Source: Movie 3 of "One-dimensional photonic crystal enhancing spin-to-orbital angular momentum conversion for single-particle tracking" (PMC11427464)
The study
The authors build a label-free interferometric scattering (iSCAT) microscope in which the sample sits on a layered photonic crystal. Each particle appears as two bright lobes (a double-helix point spread function); the angle of the line joining the lobes is used to read the particle's height (Z).

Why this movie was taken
To try the method on a living cell. An E. coli (strain JY27, motors turning in one direction only, sticky flagellar filaments) is glued to the substrate, its filament is sheared to a stub, and a 500 nm latex bead is attached to the stub to report the flagellar motor. Top left: iSCAT image of the bead, shown in red (not fluorescence; axes in µm). Top right: the same image thresholded ("binaryzation and centring"), with white dots apparently marking the lobe centres. Bottom: 3D plot of bead position (axes in nm); the red line is the track and the green dot presumably the current position; the dashed blue curve is not explained. The cell itself is not visible. No clock is printed; the text gives 2000 frames per second for this recording, but the methods give 1000 for 500 nm particles. Playback is slowed by an unknown factor.

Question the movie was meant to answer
How does the bead move in three dimensions over time, and how do the two lobes change as it moves?

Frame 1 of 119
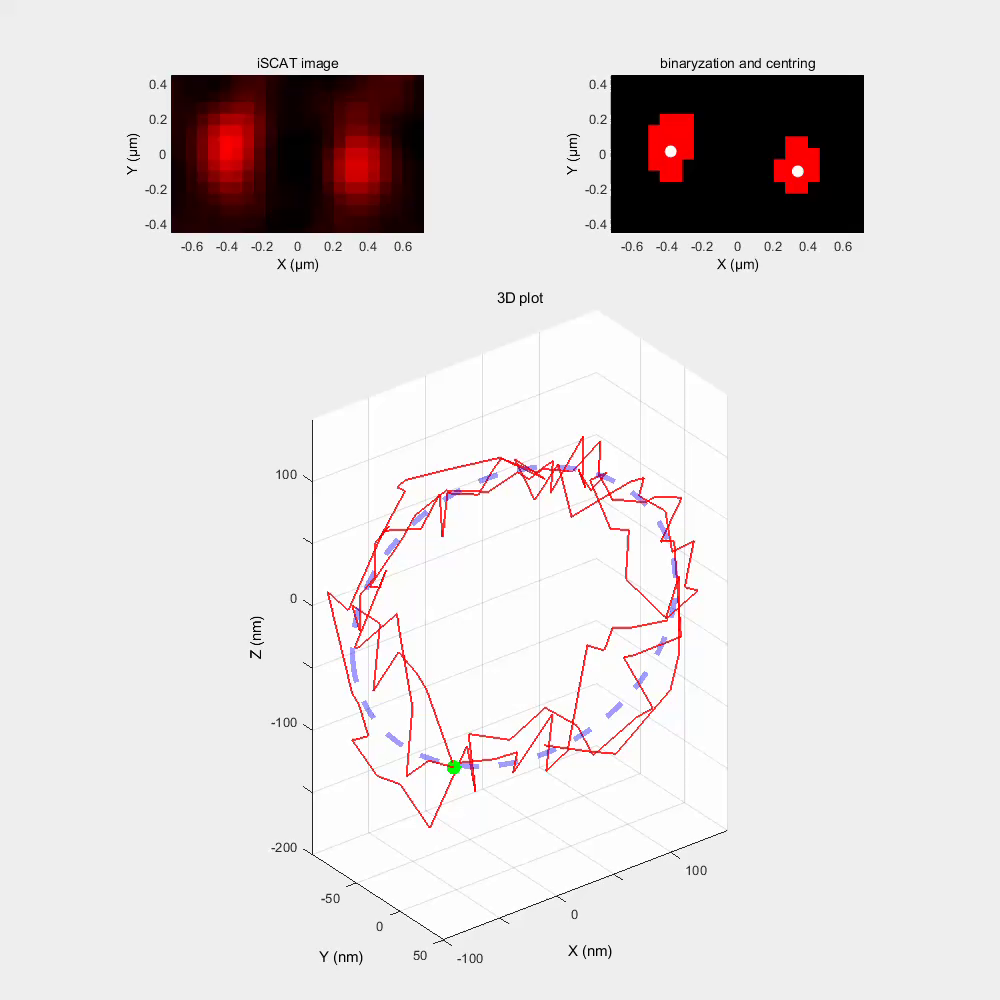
The bacterial flagellar motor is the system here: a rotary engine in the E. coli envelope, known from other work to run on protons flowing through MotA/MotB stator units. These push on FliG in the rotor, and torque passes through the rod and flexible hook to the filament. In wild-type cells, phosphorylated CheY binds the rotor and switches its direction; JY27 motors turn only one way, so any reversal in the track would more likely be bead fluctuation or tracking error than a switch. The cell is fixed and the filament cut to a stub, so rotation should carry the bead in an orbit, against viscous drag. The test is whether lobe angle can follow that orbit in height.

The whole track is already drawn, so it shows the recording's extent rather than motion so far. It makes a rough ring about 250 nm tall, smaller than the bead itself, so the bead probably turns off-centre about an axis passing through it. The ring stands steeply, suggesting a motor on the cell's side with its axis nearly parallel to the substrate. Its jaggedness probably mixes Brownian motion on the compliant hook with localization error. The bead now sits near the bottom, about its closest to the substrate if Z increases upward, with the right lobe slightly lower than the left. One frame cannot give speed or direction.

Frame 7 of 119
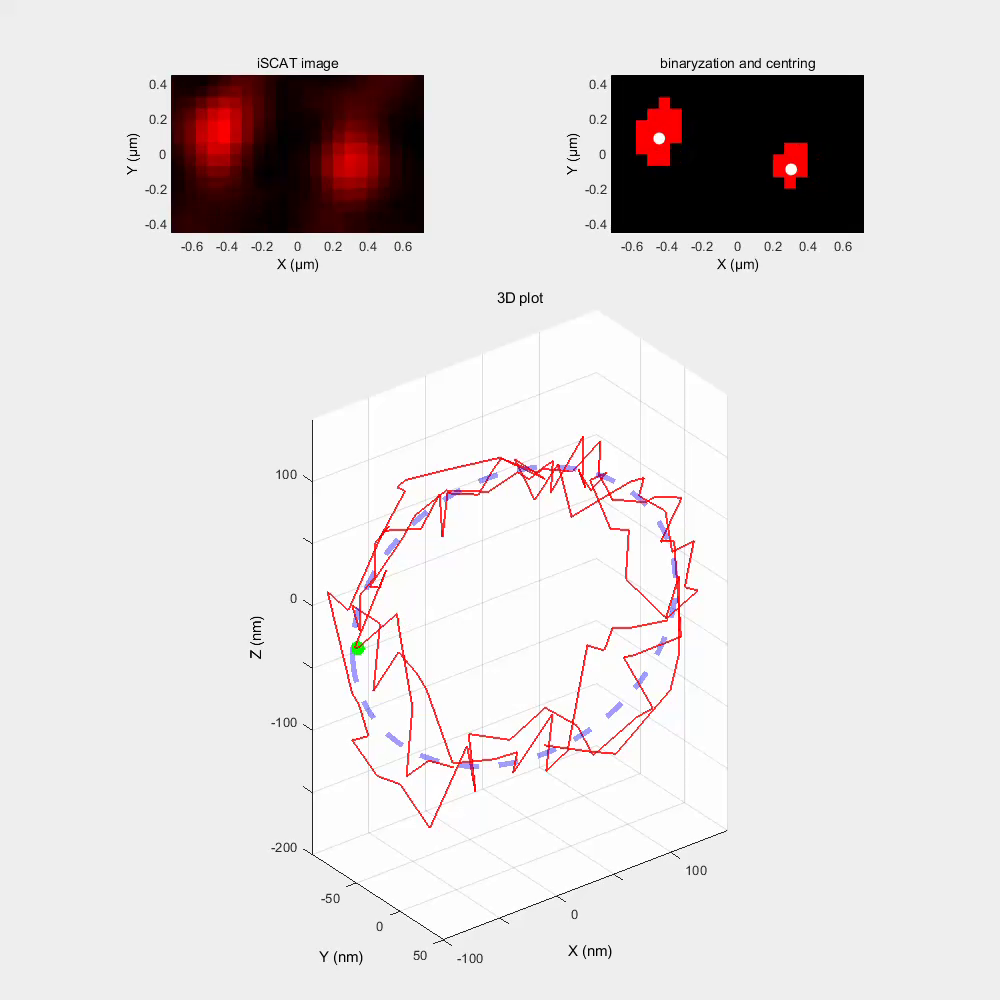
The motor is turning and has carried the bead about a sixth of the way round, up one flank from near its lowest point. As the bead rises by very roughly 100 nm, the lobe line steepens from about 9° to 13°, and its midpoint shifts sideways by about 50 nm along X and 40–50 nm along Y. Height and lateral position therefore change together, as expected for a steep orbit.

Progress is uneven. The bead advances slowly at first, makes a large jump upward and inside the ring, then moves back out to the dashed curve. That return is mostly sideways. The plot also shows a small loss of height, but the lobe line in the raw image holds steady there (about 13.4° to 13.3°), so thresholding probably made the dip. The motor did not reverse. The sideways part could be hook bending or Brownian motion.

If each movie frame is one camera frame, the average speed would be about 25–30 turns per second at 1000 frames per second, or 50–60 at 2000. The bead moves clockwise in this view, but without the cell's position that cannot tell us the motor's own rotation sense.

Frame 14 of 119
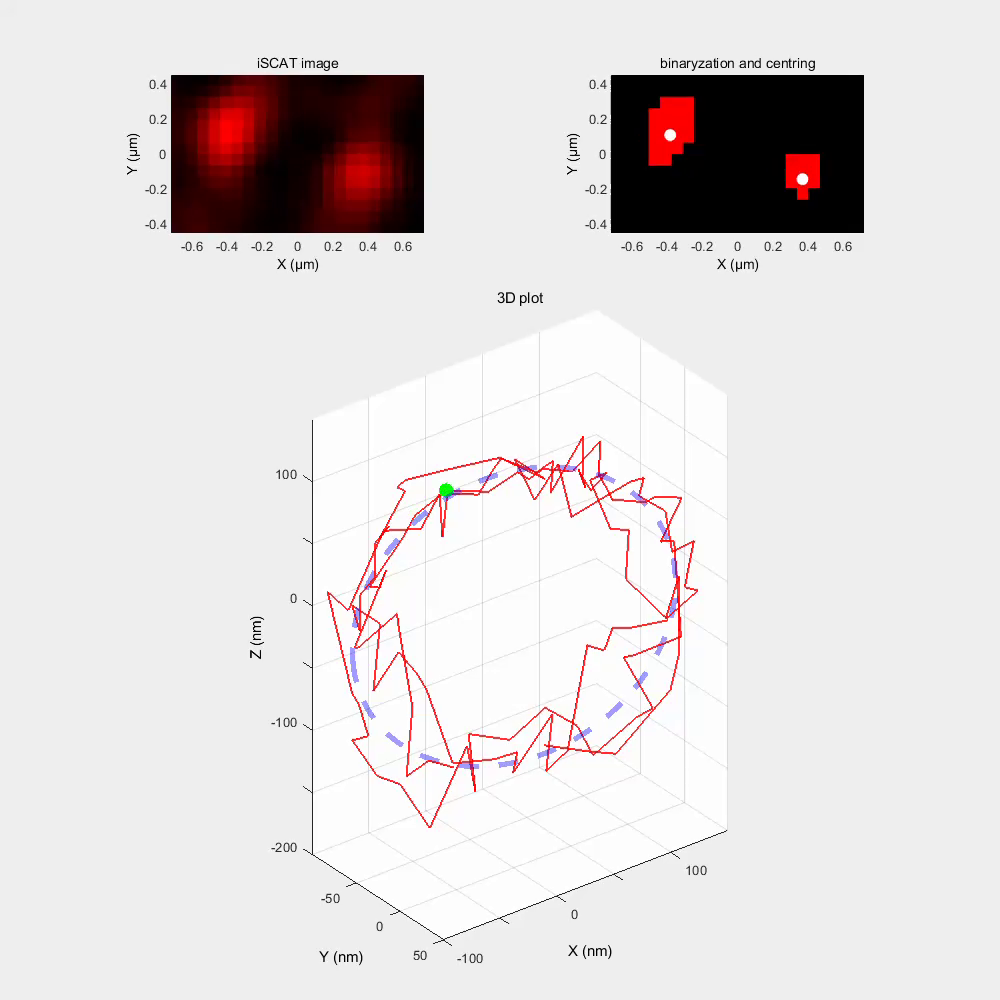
The motor keeps driving the bead the same way, lifting it up the flank of the orbit onto the shoulder near the top. The bead rises about 110–120 nm while the lobe midpoint shifts roughly 60 nm along X and 20–30 nm along Y. The lobe line steepens from about 13° to 18°, while the lobes move only 2–3% farther apart, so height is still being read mainly from rotation of the pair.

The plotted bead holds still at first, jumps upward, slips back slightly, then climbs steadily. The hold is not a repeated image, because both lobes change shape and position slightly. In the raw image the lobe line keeps steepening through most of this stretch, with a slip of only about 0.2°, so the jump and slip are largely measurement noise. Neither suggests that the motor stalled or reversed.

Overall, the bead covers about a fifth of a turn, a pace close to the earlier one. That fits fairly constant stator drive against drag. In other work, steps in stator number are separated by seconds to tens of seconds or longer (PMC9464220), far longer than this interval. Drag should change if the bead's distance from the surface or cell changes, but no clear change of speed stands out from the noise.

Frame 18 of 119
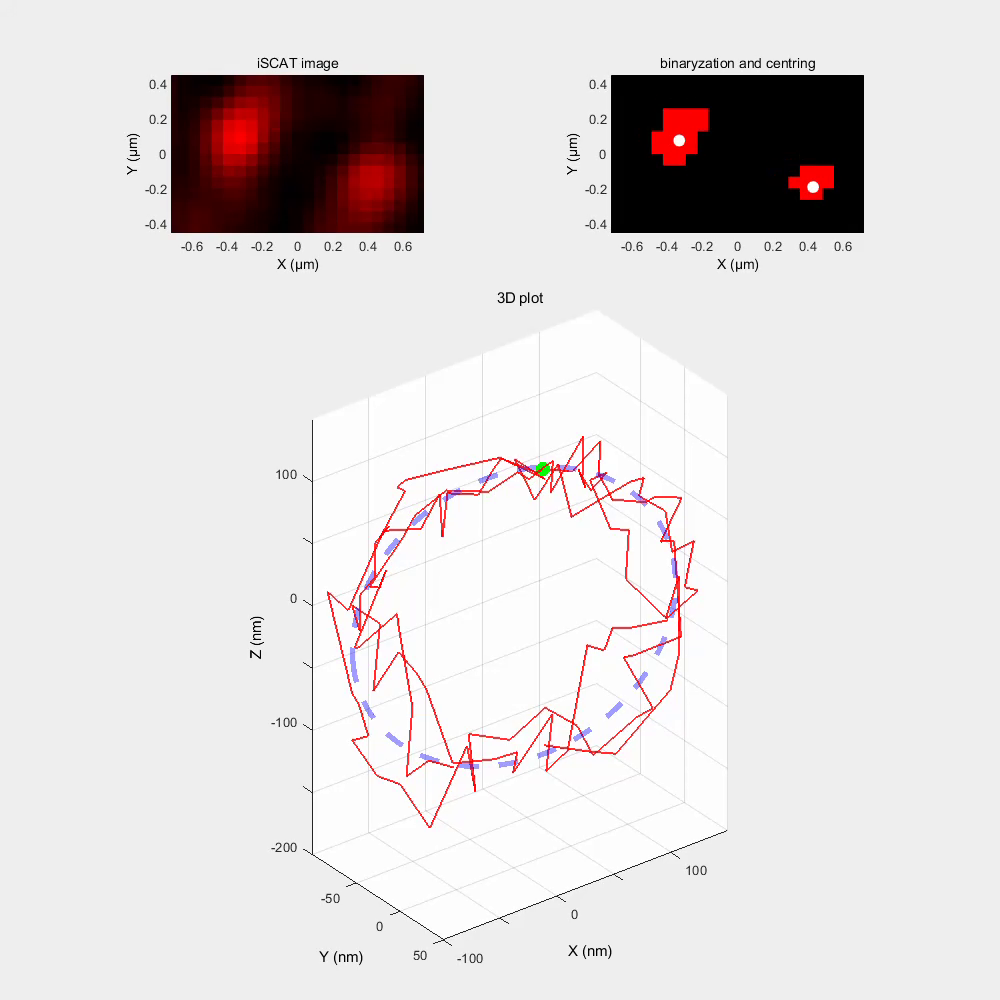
The motor keeps turning the bead the same way and has brought it to the crest of its orbit, where lift gives way to sideways motion. The bead covers roughly a tenth of a turn, shifting about 55–60 nm along X and 35–40 nm along Y, while it rises only about 10–15 nm on the plot and perhaps 30 nm judged from the raw lobes. The lobe line accordingly turns far less than on the climb (about 18° to 19–20°) as the pair translates. A steady drive around a steep circle predicts this, and the sideways path supports a motor axis lying nearly parallel to the substrate.

The average pace matches the earlier climb, but the first two steps are long and the last two short, with a small dip between them on the plot. The raw lobes show no dip at that point, so it is probably a thresholding error rather than a change in the motor. Bead fluctuation on the flexible hook could add to the uneven steps.

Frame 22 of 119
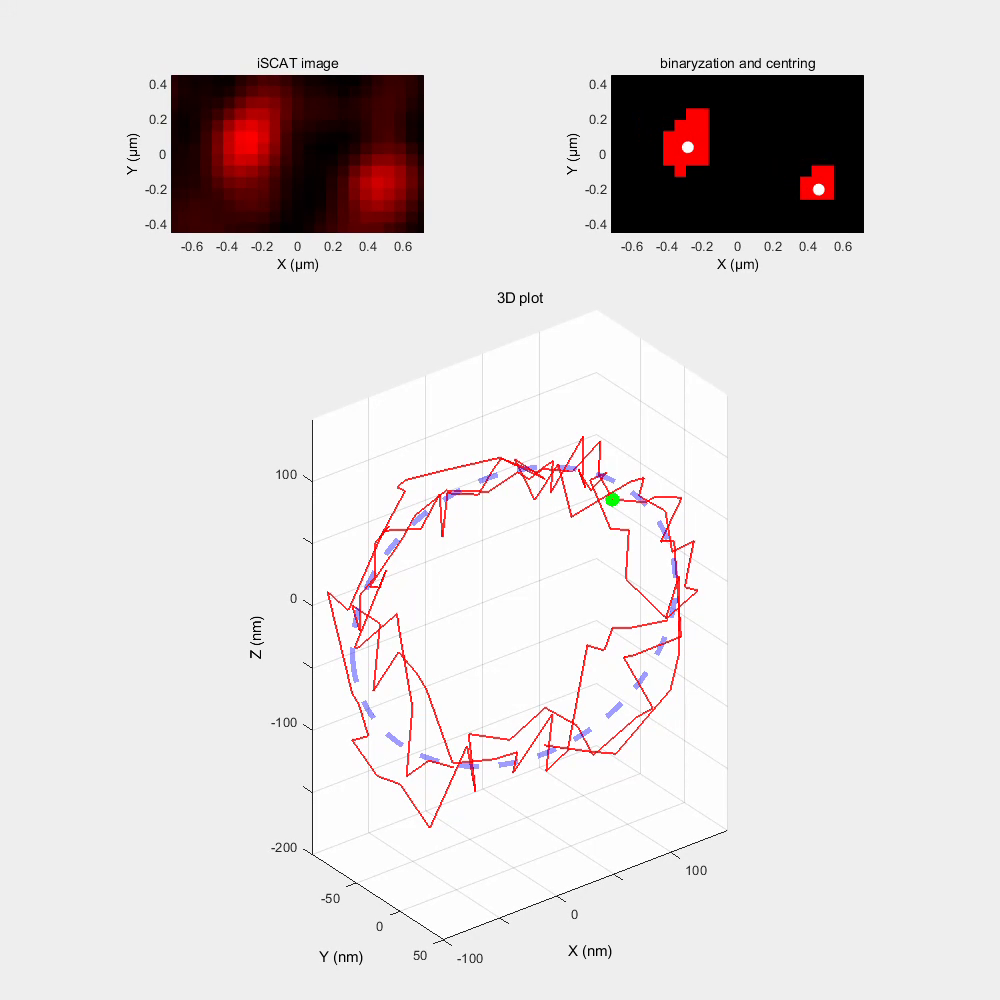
The motor carries the bead over the crest, and the orbit's descending side begins. The bead still moves sideways the same way, about 40–50 nm along X and 20–25 nm along Y, but it now loses roughly 25–35 nm of height as the lobe line eases from about 19–20° to 18–18.5°. On the climb, the same sideways motion came with a steepening line. The lobe angle therefore isn't simply tracking lateral position, which supports reading it as height.

On the plot the descent is not smooth: the bead edges sideways, leaps above the ring for one frame, then drops back to the dashed curve. During the leap the thresholded right lobe extends at its lower edge and the thresholded angle rises by more than 1°, but the lobe line in the raw image barely changes (about 19.0° to 19.2°). The leap is therefore almost entirely a thresholding error, not hook flexing.

Net progress is about a twelfth of a turn, slightly less than before but within the scatter, giving no clear evidence that motor drive changed.

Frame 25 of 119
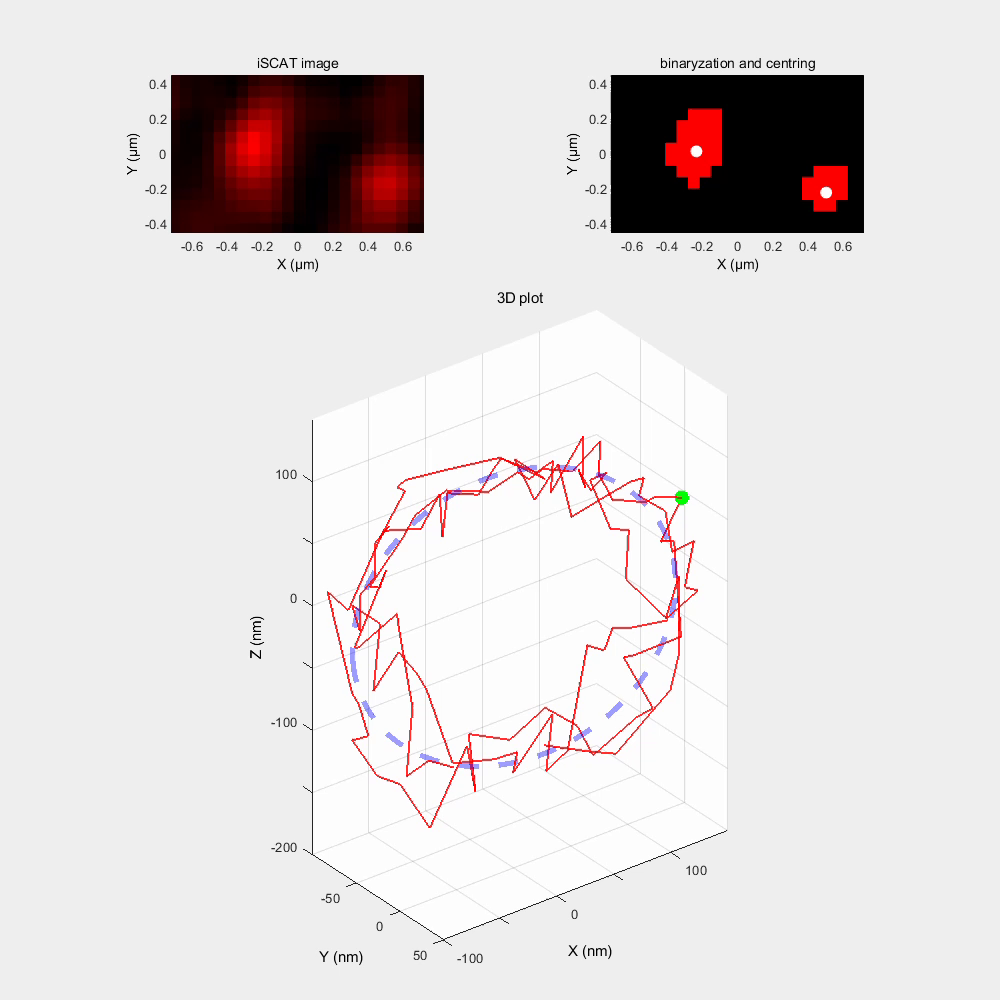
The motor still carries the bead the same way on the far side of the crest, and the bead keeps descending although the plot seems to pause. The bead shifts about 35–45 nm along X and 20 nm along Y. Plotted height falls by at most about 10 nm, but the lobe line in the raw image flattens from about 18.6° to 16.7°, a loss of roughly 40 nm. Both lobes move together as their separation shrinks by about 2%.

On the plot the bead drifts from the dashed curve to about 30 nm outside it, so only about a twenty-fourth of a turn is gained. Read from the raw lobes, it stays within about 10 nm of the ring and gains about a thirteenth of a turn, which is the average pace. The apparent slowing is therefore mostly a thresholding error in height and does not show weaker stator drive.

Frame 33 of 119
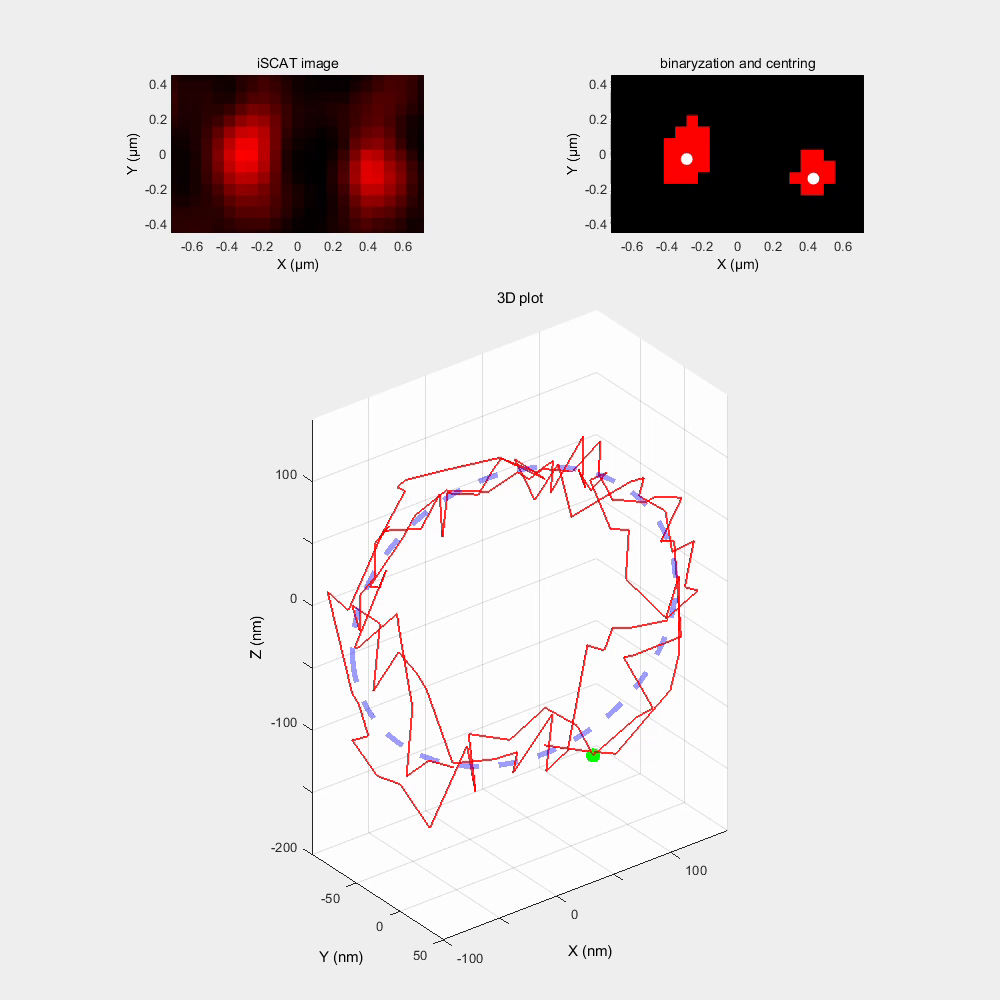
The motor sweeps the bead down the far flank of its orbit, still in the same direction, through roughly a quarter turn. The bead loses about 165–195 nm of height, and the lobe line flattens from about 17° to 9°, the angle it had near the bottom at the start. The lobe midpoint now returns about 60 nm along X, the reverse of its motion over the crest, as a steep closed orbit requires. Lobe separation shrinks by about 5–6%. It grew by a similar amount on the climb and does so in the raw image too, so it varies with height rather than being thresholding noise.

On the plot the bead drops fast, then swings inside the dashed curve and barely advances for a frame before dropping again. The raw lobe line flattens at almost every step, so the hold in height is a measurement artefact and the motor did not stall. The inward swing of about 20 nm does appear in the raw lobes, mostly as sideways motion, and probably reflects hook bending or Brownian motion.

This stretch is somewhat faster than average, but averaged from the crest onward the pace matches the earlier climb. Speed gives no sign of changed stator drive.

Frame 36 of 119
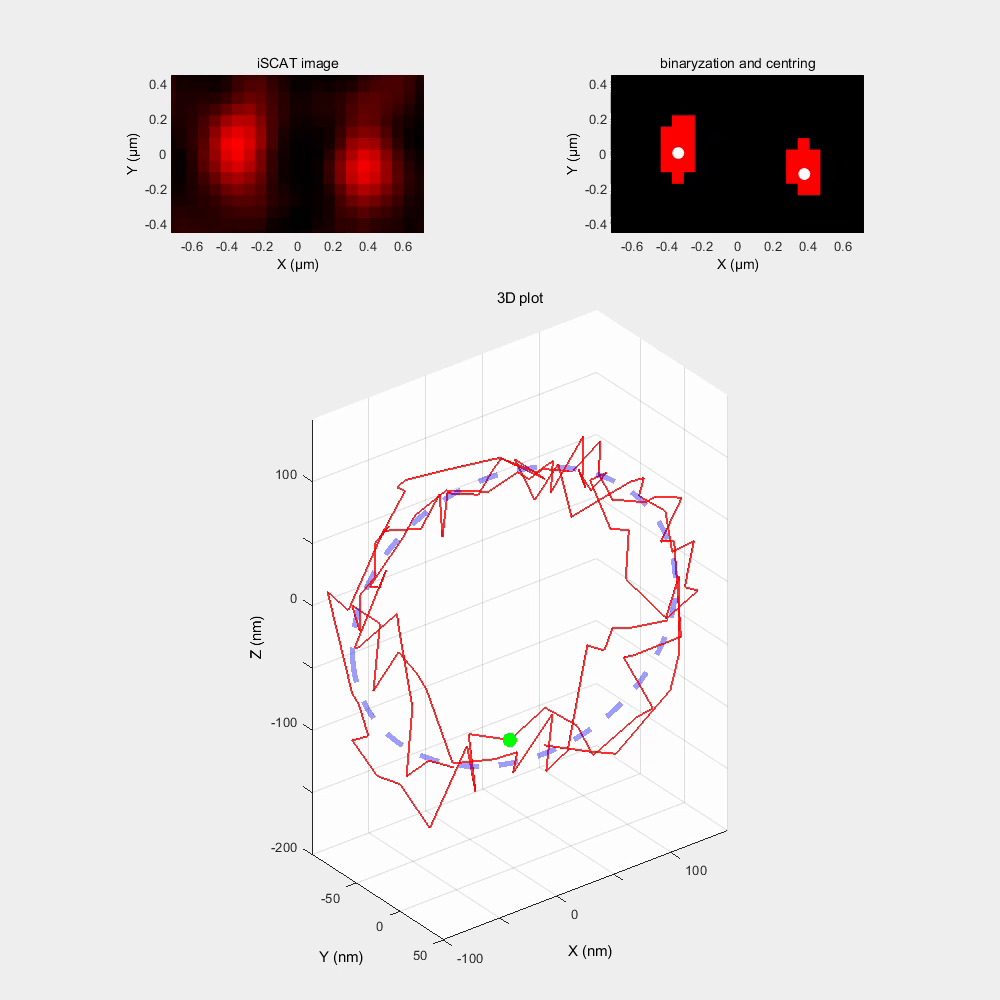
The motor is carrying the bead through the bottom of its orbit, still in the same direction. The lobe midpoint shifts about 50 nm along X and 30–35 nm along Y, both opposite to the motion over the crest. The lobe line stays near 9°, so sideways motion again dominates, as a steep closed orbit predicts.

On the plot the bead starts slightly outside the dashed curve, rises roughly 35 nm to well inside it, then drops part-way back. The lobe line in the raw image does not follow (9.2°, 9.2°, 9.1°, then 9.3°), so this rise is a thresholding error. Nothing here calls for hook flexing or contact with the substrate.

Progress is about a twelfth of a turn, close to the average pace. Summing the earlier estimates, the bead has made about nineteen-twentieths of a revolution, with no sign that motor drive changed.

